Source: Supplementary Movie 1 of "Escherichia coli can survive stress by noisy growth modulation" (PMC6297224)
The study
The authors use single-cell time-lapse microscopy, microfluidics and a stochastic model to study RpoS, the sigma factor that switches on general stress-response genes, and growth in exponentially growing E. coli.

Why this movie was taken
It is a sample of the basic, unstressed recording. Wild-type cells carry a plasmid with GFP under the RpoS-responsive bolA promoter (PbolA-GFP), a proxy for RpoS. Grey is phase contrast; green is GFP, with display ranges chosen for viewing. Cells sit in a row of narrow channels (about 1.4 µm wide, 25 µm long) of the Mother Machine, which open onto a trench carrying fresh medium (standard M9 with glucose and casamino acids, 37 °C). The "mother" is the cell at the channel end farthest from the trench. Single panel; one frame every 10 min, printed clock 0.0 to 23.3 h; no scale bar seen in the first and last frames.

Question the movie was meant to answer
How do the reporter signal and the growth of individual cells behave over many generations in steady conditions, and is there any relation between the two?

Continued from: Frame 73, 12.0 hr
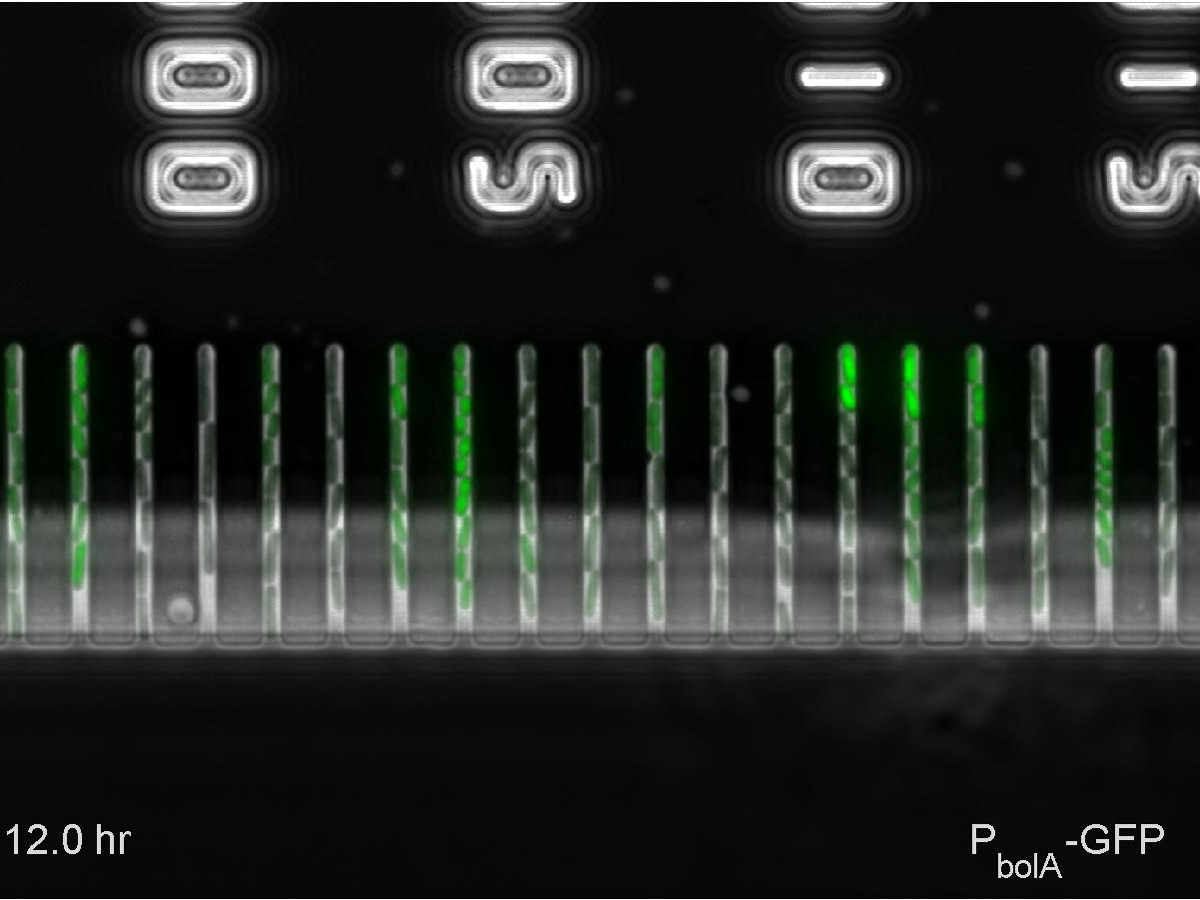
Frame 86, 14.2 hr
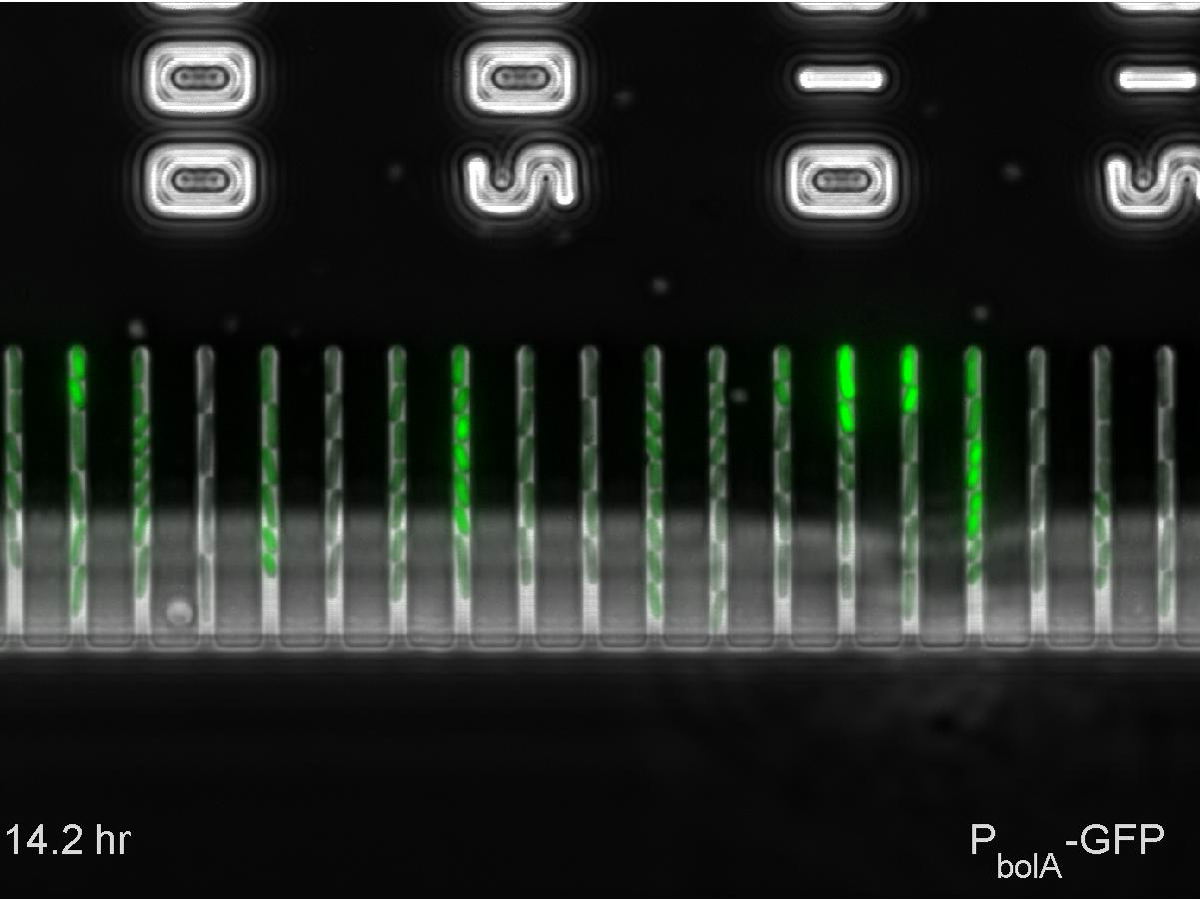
Strong RpoS activity persists in the stalled pair even as growth slowly resumes. Both cells lengthen, together by about a third over 2.2 h with no clear division, yet brighten until they saturate the display. Low dilution alone therefore no longer explains their GFP: synthesis must be continuing, so slow growth and high RpoS activity now coexist.

Next door, two bright relatives diverge. The outer one elongates and its descendants dim after about 12.7 h, while the mother divides by 13.5 h into two short, bright cells. Their shared medium again points to an internal difference, such as in RpoS activity, growth or plasmid content.

A second strong, slow state appears one channel in from the edge of view. The mother divides at about 12.4 h, and the resulting short pair brightens while lengthening by only about a quarter over 1.7 h; its outer relatives dim.

One channel beyond the diverging relatives, the family that was already brightening doubles its block length from 12.7 to 14.2 h and stays bright before its mother fades, so production offsets growth at about 40% of the dim-cell pace. On the other side of the stalled pair, a dim family begins to brighten after about 13.3 h. Elsewhere, mid-channel pulses are carried out by dimmer relatives.

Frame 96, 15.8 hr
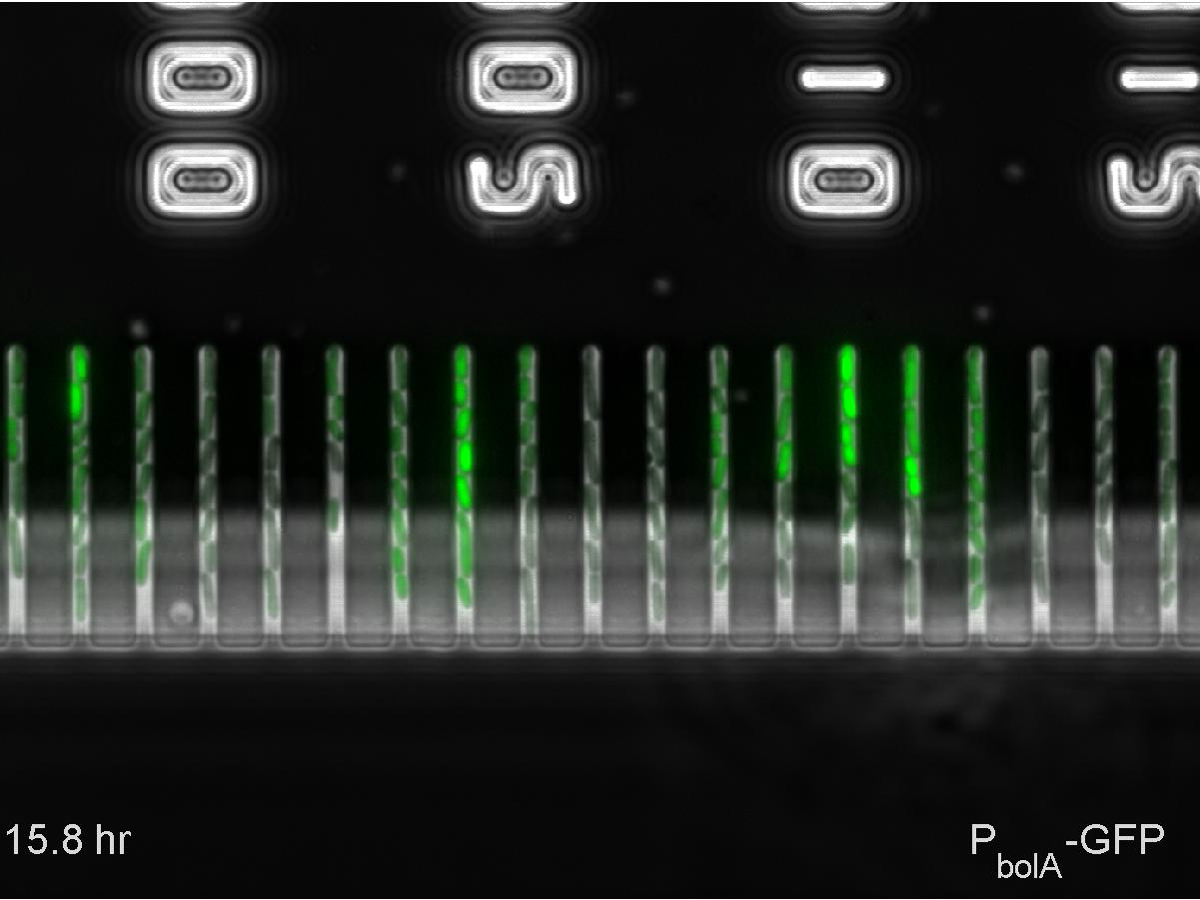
The two strongest lineages now leave their slow phase at different speeds. In the formerly stalled pair, the mother divides by about 15.0 h and the outer cell by about 15.7 h. The block is roughly 40% longer over 1.6 h yet remains very bright, so synthesis must still be offsetting dilution. Next door, the two short, bright cells and their progeny lengthen slowly at first, then faster after 15.0 h, more than doubling overall. The inner cells dim as growth accelerates, while their outer relatives stay bright. RpoS activity has probably fallen in the inner branch, letting dilution win, but the reporter's lag hides whether RpoS fell before growth recovered.

On the other side of the slow lineage, the inner family that had begun to brighten continues, its outer cells most, while slightly more than doubling in length: a pulse without arrest, but at less than half the dim-cell pace. Near the edge of view, the slow pair stays very bright and lengthens by only about a quarter. The long mid-channel family reaches its highest signal while still growing slowly and speeds up only near the end. The mid-channel bright block noted at 14.2 h is pushed out by about 15.3 h. Elsewhere, dim cells quickly refill the space left by a moderate family.

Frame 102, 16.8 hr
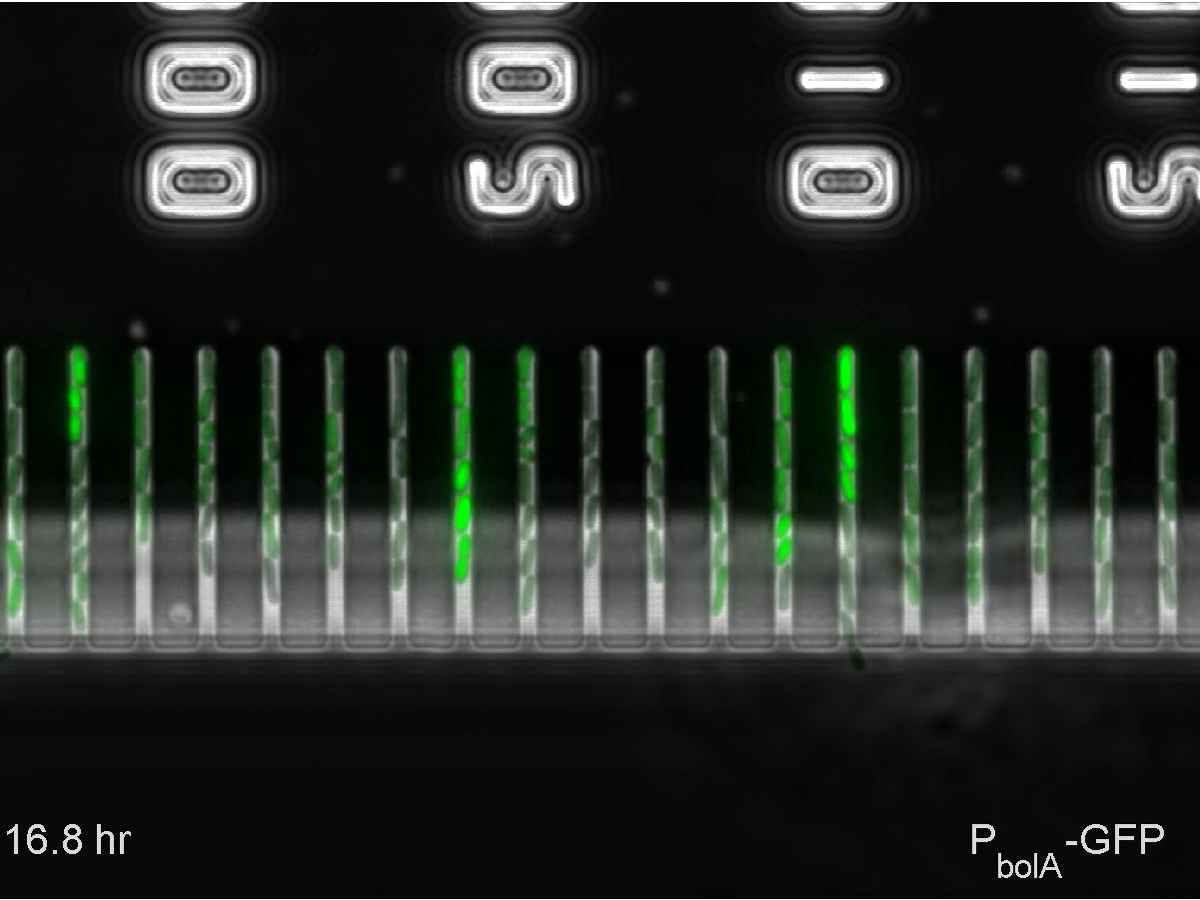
The two adjacent lineages that had both been slow now separate clearly, as if each follows its own RpoS activity. In the channel beside the formerly stalled pair, the bright outer relatives are pushed toward the opening, their distance from the closed end rising by about two thirds in half an hour, and are gone by 16.5 h. The inner cells keep dimming as they refill the channel, as expected once synthesis falls and rapid growth dilutes GFP.

The formerly stalled family expands more slowly. Its block of four cells lengthens by about 30% in an hour and all stay very bright, so synthesis still offsets dilution. The slow bright family one channel in from the edge behaves alike: its block also lengthens by about 30%, and its outer cell divides near 16.7 h while the mother scarcely grows.

High reporter does not fix one growth rate, however. In the long mid-channel family several channels away, the block lengthens by roughly half, its outer cells brightest, as growth regains nearly the dim-cell pace. The family bright since about 13.5 h keeps two bright outer cells as growth behind carries them outward. Elsewhere, a few dim families brighten modestly, probably weak new pulses.

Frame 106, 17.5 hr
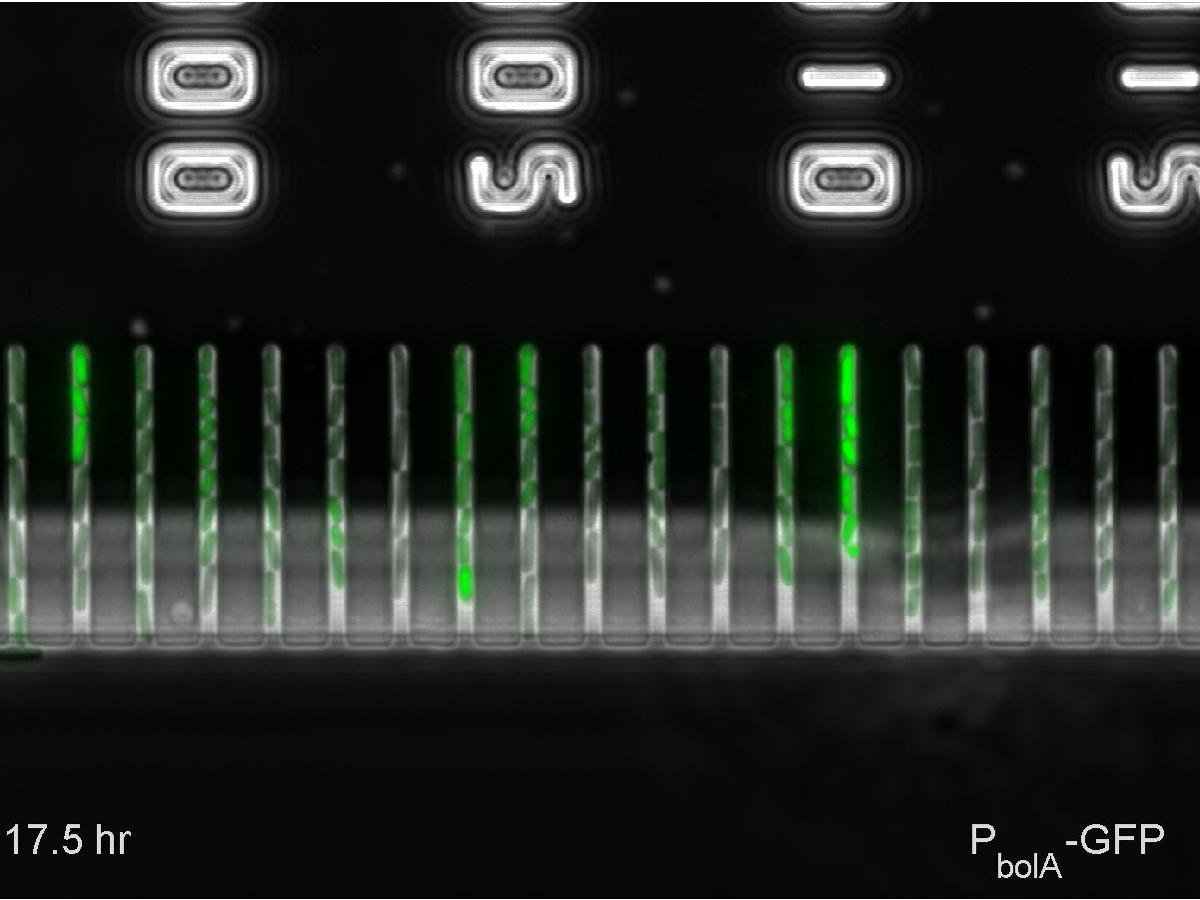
Growth is recovering in the formerly stalled family before its reporter clearly falls. The bright block at the closed end lengthens by roughly 40% in 40 min, against about 30% in the previous hour. With the last dim outer relatives gone, the cells still in the channel are nearly all very bright. Some synthesis probably continues, but such a bright display could hide a modest fall, and GFP's lag could conceal an earlier drop in RpoS activity. The slow bright family one channel in from the edge lengthens by about a quarter and also stays bright, but its outer cells do the growing.

In the long mid-channel family, the brightest outer cells are carried outward until only one remains, while dimmer cells fill the space behind. Its pulse is therefore clearing by dilution and export. The family bright since about 13.5 h also loses its two bright outer cells, but its innermost cells now brighten, as does the mother beside the mid-channel family. These rises need new synthesis or plasmid gain, and probably mark fresh pulses while both families keep growing, the second at a reduced pace.

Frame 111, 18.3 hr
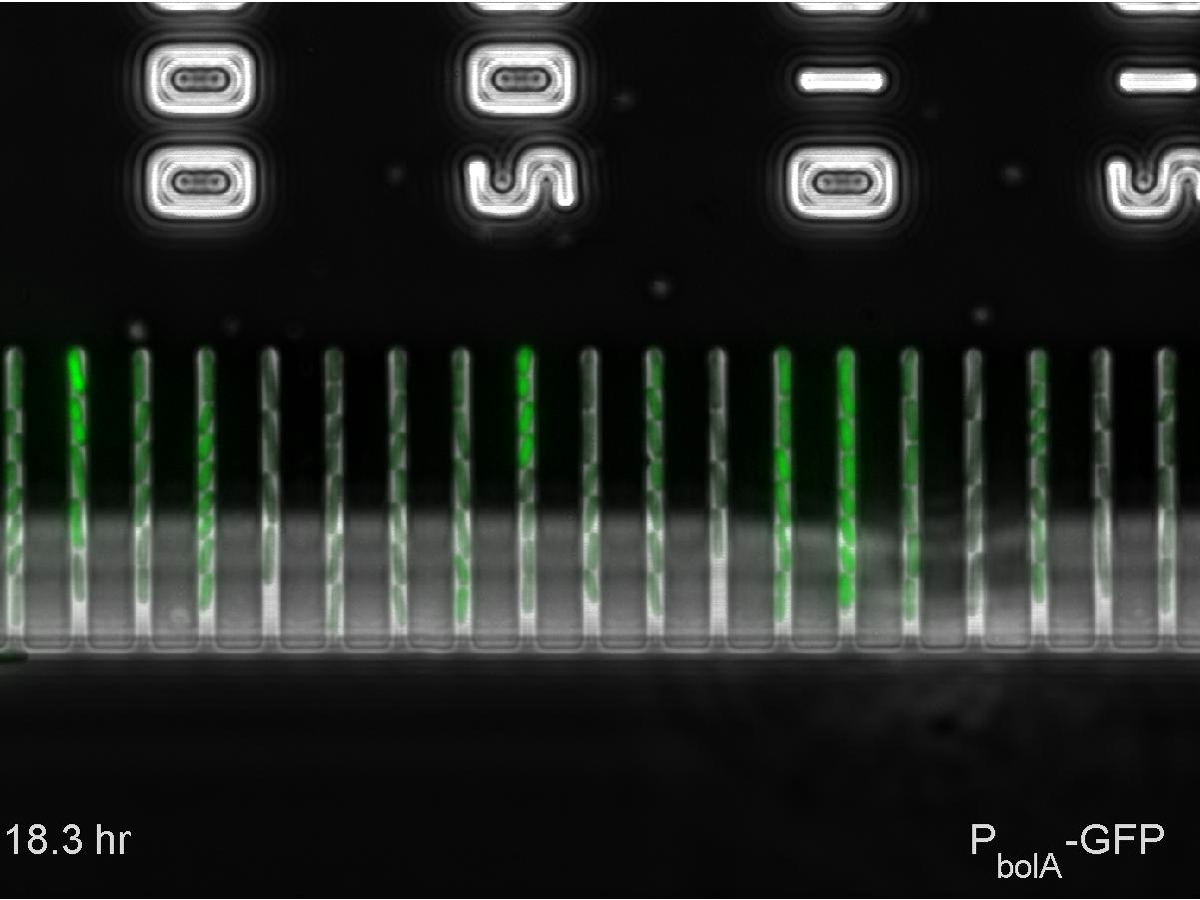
Dilution finally shows in the formerly stalled family. Its very bright block lengthens by about 35-40% in half an hour and reaches the opening by about 18.0 h; by 18.3 h its cells, mother included, are visibly dimmer. Growth therefore recovered before the reporter clearly fell. RpoS activity may still have dropped earlier, hidden by GFP's lag and the bright display. Synthesis has probably now fallen below what dilution removes.

The bright family one channel in from the edge splits as it expands. Its block grows by roughly 70% in 50 min, but nearly all of that growth is in the outer descendants, which fade; the mother lengthens by only about 10% and stays brightest. Within one family and medium, slow growth and strong RpoS activity have stayed together while fast growth and dilution have separated off.

In the next bright channel, beside the clearing mid-channel family, the inner block brightens while lengthening by about 30%, so production outpaces dilution and the new pulse strengthens without arrest, though at well under half the dim-cell pace. The mid-channel family itself loses its last bright cell by 17.7 h, leaving dim to moderate descendants.

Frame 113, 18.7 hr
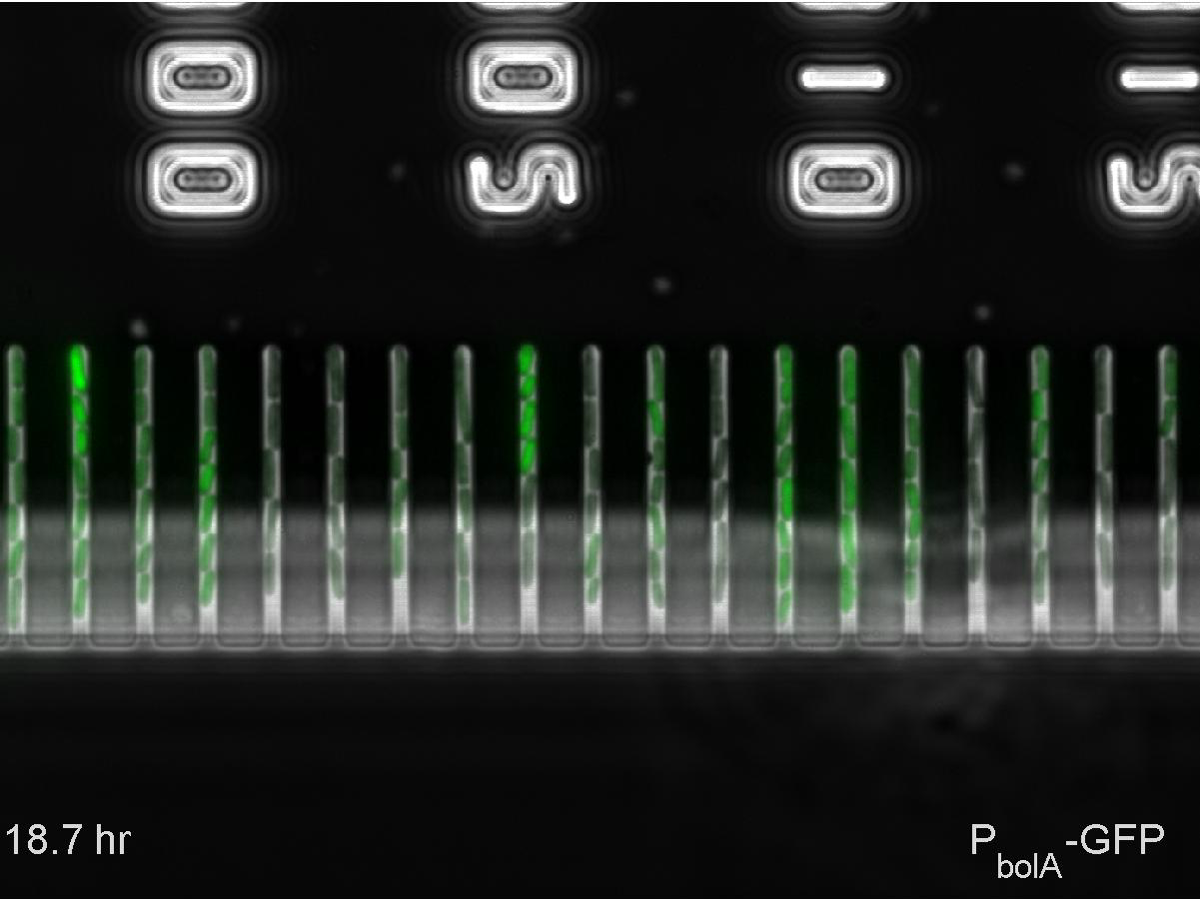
Fast growth is now visibly clearing the reporter from most of the bright families, while one family holds a strong pulse by growing slowly and still making GFP. The formerly stalled family dims along its whole channel, mother included, so synthesis now falls well short of dilution. In the equally full channel next to it, the inner cells also dim, and a brighter mid-channel group is carried about 40% farther from the closed end in 20 min, fast growth despite considerable inherited GFP.

The family near the edge of view splits further: its outer cells keep moving outward and fading, while the mother and nearest relatives stay bright. By contrast, the strengthening family's compact bright block lengthens only about 10%, similar to its previous pace, and remains bright. RpoS activity is probably still high there, although slow dilution helps.

In two dimmer channels, a cell just beyond the mother brightens modestly, perhaps the start of weak pulses; 20 min is too short to be sure.

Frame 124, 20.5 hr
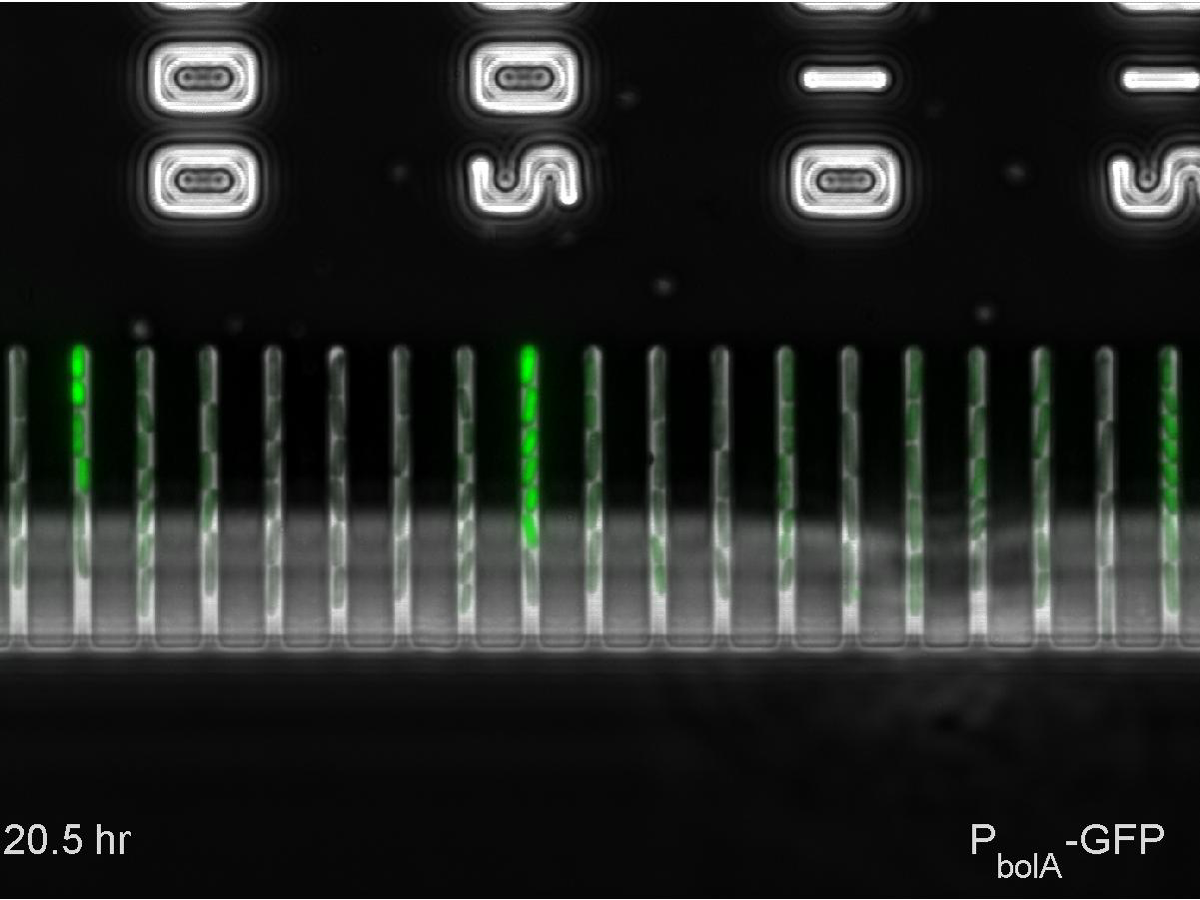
RpoS activity now stays strong in two slowly expanding lineages, while fast growth clears it from most others. In the strengthening family, the bright block lengthens by roughly 55-60% over 1.8 h and still brightens, so synthesis must outpace dilution. Its expansion quickens after about 19.8 h with no visible loss of GFP. In the near-edge family, the mother never loses her signal. She divides at about 20.0 h, her first division in more than seven hours, into two short, very bright cells, while the moderately bright cells beyond her lengthen faster and the faded outer relatives leave. In dim lineages, that time would allow about a dozen doublings.

The formerly stalled family and its neighbour are mostly dim by 19.3 h, completing their dilution. Two channels beyond the strengthening family, a mid-channel pair brightens, but dim relatives more than double the distance behind it between 19.0 and 19.7 h and expel it by 20.2 h. A similar group elsewhere is lost by 20.5 h, so a pulse persists in the channel only if it reaches the mother's branch. At the opposite edge, a family brightens while growing, probably a fresh pulse.

